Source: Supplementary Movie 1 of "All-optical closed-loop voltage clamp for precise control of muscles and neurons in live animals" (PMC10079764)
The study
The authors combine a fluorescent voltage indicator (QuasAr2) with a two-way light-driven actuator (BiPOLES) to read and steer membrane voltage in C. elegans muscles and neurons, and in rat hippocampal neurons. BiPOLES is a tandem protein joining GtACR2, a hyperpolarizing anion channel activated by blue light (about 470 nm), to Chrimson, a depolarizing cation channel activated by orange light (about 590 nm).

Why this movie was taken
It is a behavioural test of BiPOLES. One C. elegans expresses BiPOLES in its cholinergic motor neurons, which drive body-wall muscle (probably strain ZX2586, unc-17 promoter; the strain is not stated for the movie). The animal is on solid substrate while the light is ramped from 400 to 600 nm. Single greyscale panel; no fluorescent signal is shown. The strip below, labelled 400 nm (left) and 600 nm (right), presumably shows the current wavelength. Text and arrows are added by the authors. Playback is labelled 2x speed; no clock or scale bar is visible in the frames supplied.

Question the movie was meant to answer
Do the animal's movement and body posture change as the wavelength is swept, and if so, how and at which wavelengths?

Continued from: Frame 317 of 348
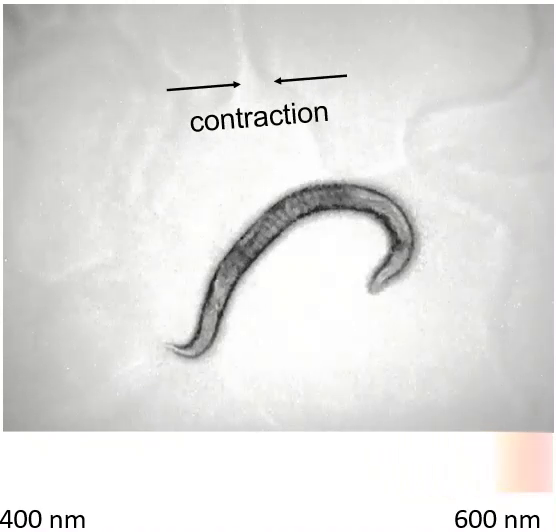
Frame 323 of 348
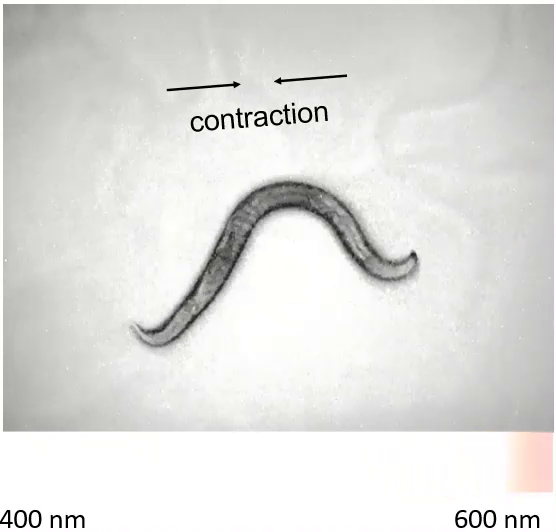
The motor circuit again reverses the head and passes a bend tailward, so the cholinergic neurons still excite the two sides in alternation at the front near Chrimson's peak, at roughly 590 nm. The worm first releases its deep hook as the head swings outward and its tip turns the opposite way. That new curvature then spreads into the neck as an opposite bend. The former long arc tightens into a bend whose apex lies farther back, within the dark gut, while the posterior body is nearly straight ahead of a tail still curled to its usual side.

This resumed wave makes an ordinary deep turn a reasonable reading of the arc I linked to disrupted alternation. The gut and pale internal mark barely advance over the substrate once stage movement is allowed for, so propulsion is poor even though the bend travels. The body is still contracted, about 9% shorter than at the start and thicker. Chrimson-driven tone on both sides probably stiffens the trunk and reduces thrust, which would leave alternation visible mainly at the head; slippage after a turn would look similar.

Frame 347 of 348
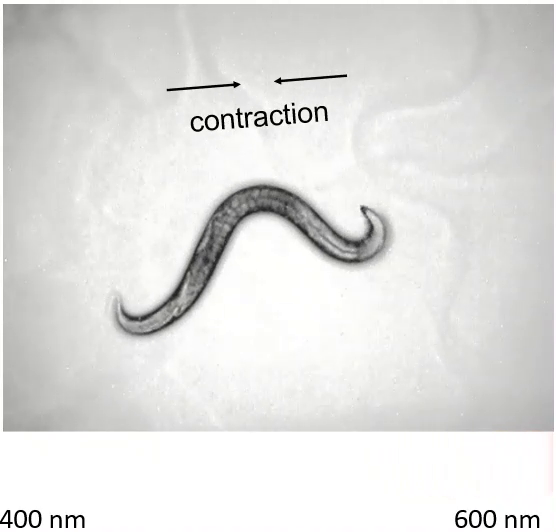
The motor circuit slows almost to a stop as the sweep ends near 600 nm, with contraction held one-sided at each end of the worm. Head and neck muscles first deepen the new turn into a tight hook, while the tail curls more strongly toward the same side. The mid-body bend stays nearly fixed on the substrate and the gut barely advances through it, then the posture becomes almost static. The head does not reverse before the movie ends, staying on one side about twice as long as it did in green light.

The worm is now about 9% shorter along its curves than at the start, about 13% shorter than during the blue arrest and about a tenth thicker. Body-wall muscle on both sides must therefore be contracted, with the end curls superimposed. This is what Chrimson should do by holding the cholinergic neurons depolarized, and the near-paralysis probably follows because neither side relaxes enough to pass a bend back. A pause during a turn, or repeated frames at the very end, could mimic the stillness but not the shortening. Across the sweep the animal thus relaxes and stops in blue, crawls in green, and contracts and nearly stops in orange, although one animal without a control cannot prove that BiPOLES is the cause.

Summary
The worm crawls when cholinergic motor neurons excite dorsal and ventral muscle in turn, sending bends tailward. BiPOLES lets light bias these neurons' voltage. Their voltage is not recorded here, so muscle is the readout. With no clock, times are given as frames; wavelengths are read from the middle of the strip and are good to about 15 nm.

The worm crawled forward at the start (frames 1-23, up to about 405 nm). By about frame 29 (410 nm) it had stopped, and it became about 4% longer, probably because GtACR2 silenced the neurons and muscle relaxed. It held one posture until about frame 179 (500 nm). The head moved first (by frame 194), and a full travelling wave had returned by frame 221 (about 530 nm) as the body came back to its starting length.

From about 535 nm the worm crawled while growing shorter and thicker. Its head turns lasted longer above about 550 nm, and its tail stayed curled to one side. Forward progress had nearly ended by frame 296 (about 575 nm). The wave faltered (frame 317), resumed with almost no thrust (frame 323), and motion nearly stopped near 600 nm (frame 347).

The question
Yes, both movement and posture change with wavelength. The worm is relaxed and still from about 410 to 500 nm (frames 29-179), crawls at about 510-570 nm (frames 194-290), and is contracted and nearly paralysed from about 575 nm on (frames 296-347).

Length along the body curve supports this. It is about 4% above the starting value in blue, about 5% below it by 550 nm (frame 254) and about 9% below it at the end. Spacing of the pharynx and gut gives nearly the same change, so the thin tail is not the cause, and girth rises by about a tenth from blue to orange. Other work on BiPOLES in these neurons found +3% at 480 nm and -10% at 560-600 nm, reversing between 480 and 520 nm and absent without retinal, the opsins' cofactor (PMC8313717). That makes BiPOLES the likely cause, but this movie shows one animal without a control, so native light responses and spontaneous pauses are not excluded.

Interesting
The head recovers before the trunk (frame 194). Head motor neurons may be more excitable, or express less BiPOLES. The order is clear in this animal, but its cause is a guess. Repeated sweeps in both directions, with calcium imaging and expression measured in head and trunk neurons, would test it.

The mid-body bend persists through the blue arrest (frames 29-179) although the body has lengthened. Briefly inhibited muscle normally lets the body straighten elastically (PMC8560089), so something must hold the bend: the substrate, or residual tone. Tone is plausible, since a worm stopped by its RIS neuron keeps its bends with only slight lengthening (PMC6736843). I cannot choose between them. Repeating the arrest in liquid, or imaging muscle calcium, would distinguish them.

The worm contracts well before it stops. It is shorter and thicker by frame 230 (about 535 nm) yet still crawls, and the head alternates until frame 323. Chrimson may first add tone to both sides beneath the rhythm, with GABAergic cross-inhibition protecting alternation until the drive grows too strong. I am fairly sure of the sequence and unsure of the cause. Stepping orange intensity in normal and GABA-deficient worms, with controls lacking retinal, would test it.

